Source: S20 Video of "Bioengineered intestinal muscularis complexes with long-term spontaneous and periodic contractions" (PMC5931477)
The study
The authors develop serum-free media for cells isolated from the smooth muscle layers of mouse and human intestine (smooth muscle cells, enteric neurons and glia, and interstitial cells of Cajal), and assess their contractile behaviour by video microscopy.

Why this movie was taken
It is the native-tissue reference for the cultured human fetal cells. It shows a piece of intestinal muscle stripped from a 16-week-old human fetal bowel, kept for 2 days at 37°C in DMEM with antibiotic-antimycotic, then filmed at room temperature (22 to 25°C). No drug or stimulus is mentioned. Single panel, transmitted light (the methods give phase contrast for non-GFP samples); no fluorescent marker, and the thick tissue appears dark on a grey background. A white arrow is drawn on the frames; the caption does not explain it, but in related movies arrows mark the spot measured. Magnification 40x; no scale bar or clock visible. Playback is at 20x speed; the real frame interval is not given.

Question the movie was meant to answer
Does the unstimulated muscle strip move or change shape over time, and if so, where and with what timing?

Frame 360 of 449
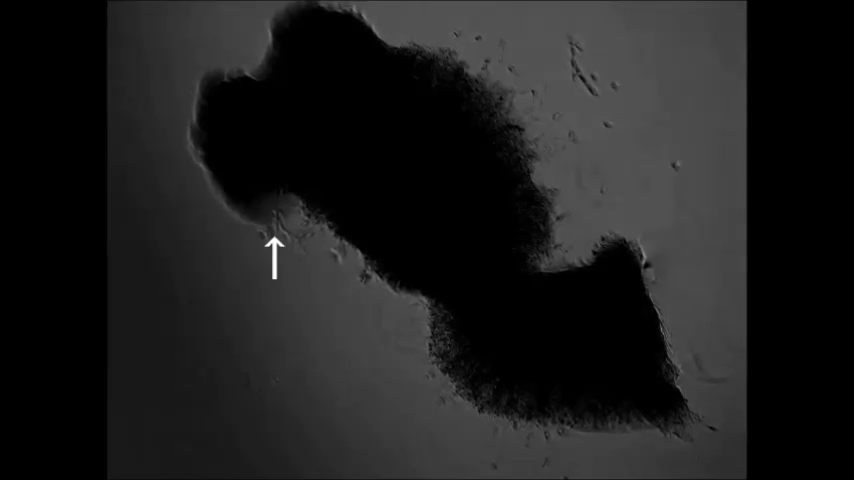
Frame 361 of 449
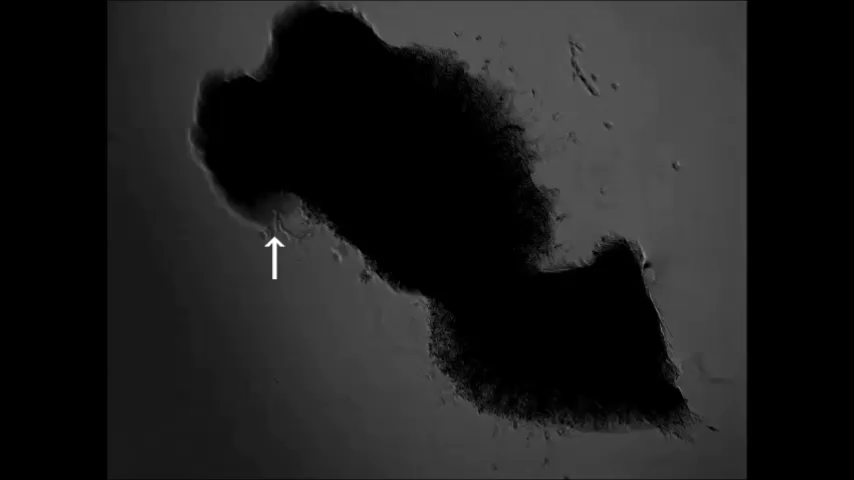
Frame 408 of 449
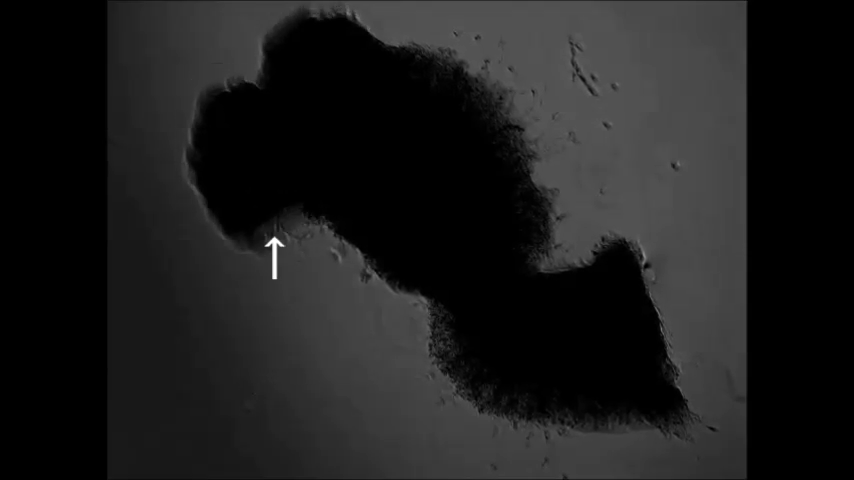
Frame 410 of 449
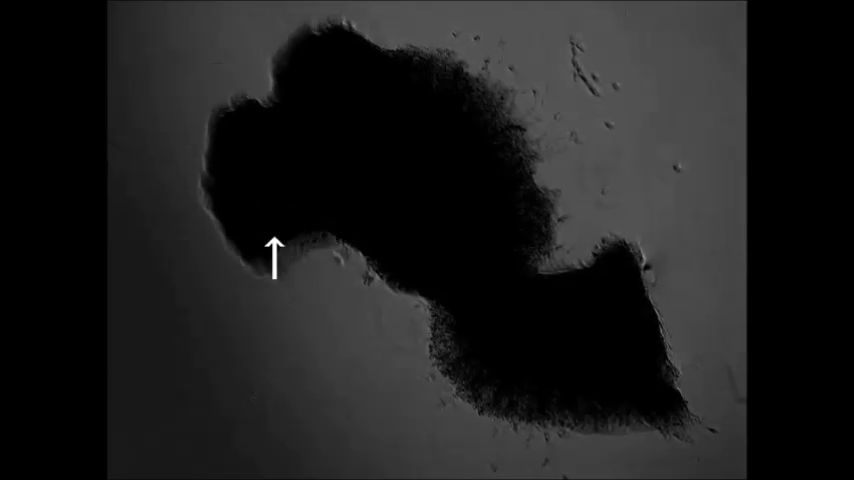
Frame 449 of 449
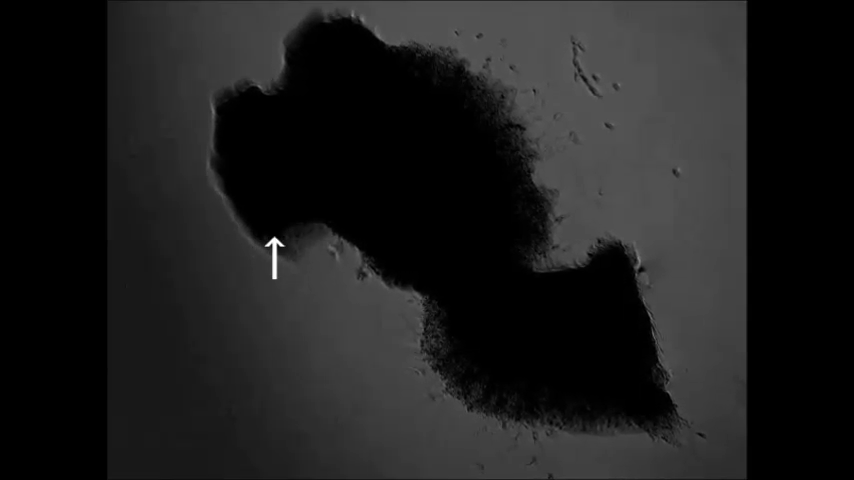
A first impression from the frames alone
The contraction has two successive directions: bending across the strip, then pulling in along its length. Seen: between about frames 405 and 410 the lobe's upper corner moves mostly toward the notch, with its outer rim drawing in only a little. By frame 423 the corner and rim have moved mainly toward the main body, along the strip's long axis. A single bundle group shortening in place should keep a more constant direction. Inference: bundles on the notch side may act first and axial bundles later, as if two muscle layers or two regions were recruited in sequence. A passive geometric cause is possible, since a bent flap changes the line of pull.

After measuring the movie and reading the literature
Fetal gut muscle strip bends, then shortens
In the single large contraction filmed of one human fetal gut muscle strip, the free end starts to swing sideways slightly before it is pulled in along its length, as one smoothly turning movement whose cause (regions acting in turn, or passive bending) the movie cannot settle.

What cannot be tested comes first: there is one large event in one strip, with no calcium, force or fibre data, so the cause of the sequence is open.

The strip is nearly still for 400 frames, drifting by at most about 15 px, then makes one stroke. Tracking shows that the reader's main point is real but too schematic. The lobe pushes slightly outward (f406), swings toward the arrow side, and while still swinging is increasingly pulled toward the body. Sideways movement reaches half its size 0.6-2.4 frames before lengthwise movement at 8 of 8 landmarks, of which 3 were checked by backward tracking. The direction turns smoothly over f406-413; there are not two separate strokes. By f410 the rim had already moved about 53 px. After f413 lengthwise gain is 1-3 px; what changes the net direction by f423 is a sideways return of 9-15 px.

Part of that return is the whole piece rocking by about 2 degrees and then nearly 3 back. Removing it cuts the upper corner's return from 11 to 2 px but leaves 7 of 15 px at the rim. The order then becomes clearer: at f410 sideways motion is 82-97% complete and lengthwise motion about half (4 landmarks).

Is it passive? Each landmark's inward path is a good circular arc (4 of 4), which meets half of the reader's refutation test. But centres and radii differ, rigid lobe rotation is only 8 degrees, and its centre wanders off frame. A fixed rigid hinge fails; a soft bend does not. Lengths lean toward staggered regions: concave distances drop first and convex ones 1-5 frames later. The support is modest, because all lobe lengths first lengthen a little, only two of three convex pairs stretch clearly, and half-times mostly differ by 1-2 frames. The junction with the lower block shortens late on two lines and lengthens on a third, and the lower block itself changes about 1%, so its late movement may be passive. Curling out of plane also remains possible.

Other strips trace open loops at 9 of 11 landmarks, but drift and weak tracking prevent a test of order.

The paper uses S20 only for spontaneous contraction and period; the figures opened plot no S20 trace. Fetal human gut of similar age is known to show contractions travelling both ways, and staggered or passively coupled axes are described in intact gut. This is a modest new instance.

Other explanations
1. Passive geometry, about 25%: one contraction at the lobe base bends a soft flap and turns the line of pull. For: each landmark's path f406-413 is one smooth arc (4 of 4, rms 0.4-1.1 px). Against: centres differ (277,73; 272,127; 355,56; 313,53), radii 49-103 px; rigid lobe rotation is only 8 deg (6 net of body), with 8 px misfit, while step direction turns over 100 deg; the instantaneous centre moves from (402,177) at f407 to (1123,-537) at f412. A fixed rigid hinge is rejected; a soft bend is not.

2. Rolling or curling out of plane, about 13%, possibly contributing. For: dark area rises 0.7% from f405 to f408, then is 2.8% below f405 at f423; a translucent crescent appears under the lobe; notch-rim3 distance grows 21%; only silhouette edges are followed. The early rise may be partly tissue entering from the clipped top edge. Against: lobe shortening of 20-33% far exceeds the area loss, though area loss is a weak test of curling.

3. Two muscle layers in turn, about 8%. For: two roughly perpendicular components with different timing. Untested: no fibre map; the strip is irregular.

4. Drift, stage or compression, under 2%: debris moves 1-13 px against about 73 px for the rim; keyframes do not coincide.

Remainder: unmodelled mixtures of these.

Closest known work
Nearest: PMC10170115 (opened): human fetal small intestine ex vivo; contractions travel both ways from initiation points at 13-15 weeks (putatively myogenic) and at 18 weeks. Same: spontaneous fetal contractions spreading between regions. Differs: intact segments, diameter maps. Left as new: only the two-dimensional path within one stroke of one isolated strip.
PMC5900429 (opened): review; longitudinal shortening in advance of circular constriction, and passive movement of one layer or place by another. Same: staggered axes. Differs: intact animal gut, and the opposite order if across were circular, which is unknown.
PMC10703907 (opened): mouse jejunum, longitudinal before circular contraction. Same: staggered axes. Differs: intact distended gut.
PMC5931477 (source, opened): calcium spread along contracting spots in mouse cultures (Fig 4E caption). Same: sequential regions. Differs: cultures.
PMC5319669 and PMC6882407: abstracts only, not opened.

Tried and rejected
Fixed rigid hinge: rejected. Camera drift or keyframes as cause: rejected. Whole-body rocking as full explanation: rejected; accepted as part of the sideways return. A second large stroke in this movie: none. Shortening inside the lower block: not found beyond about 1%. Lobe-tip tracking: discarded, caught by the drawn arrow. Loops in other strips as proof of the same order: not accepted. Searches on human fetal motility and two-axis strip motion found no match.

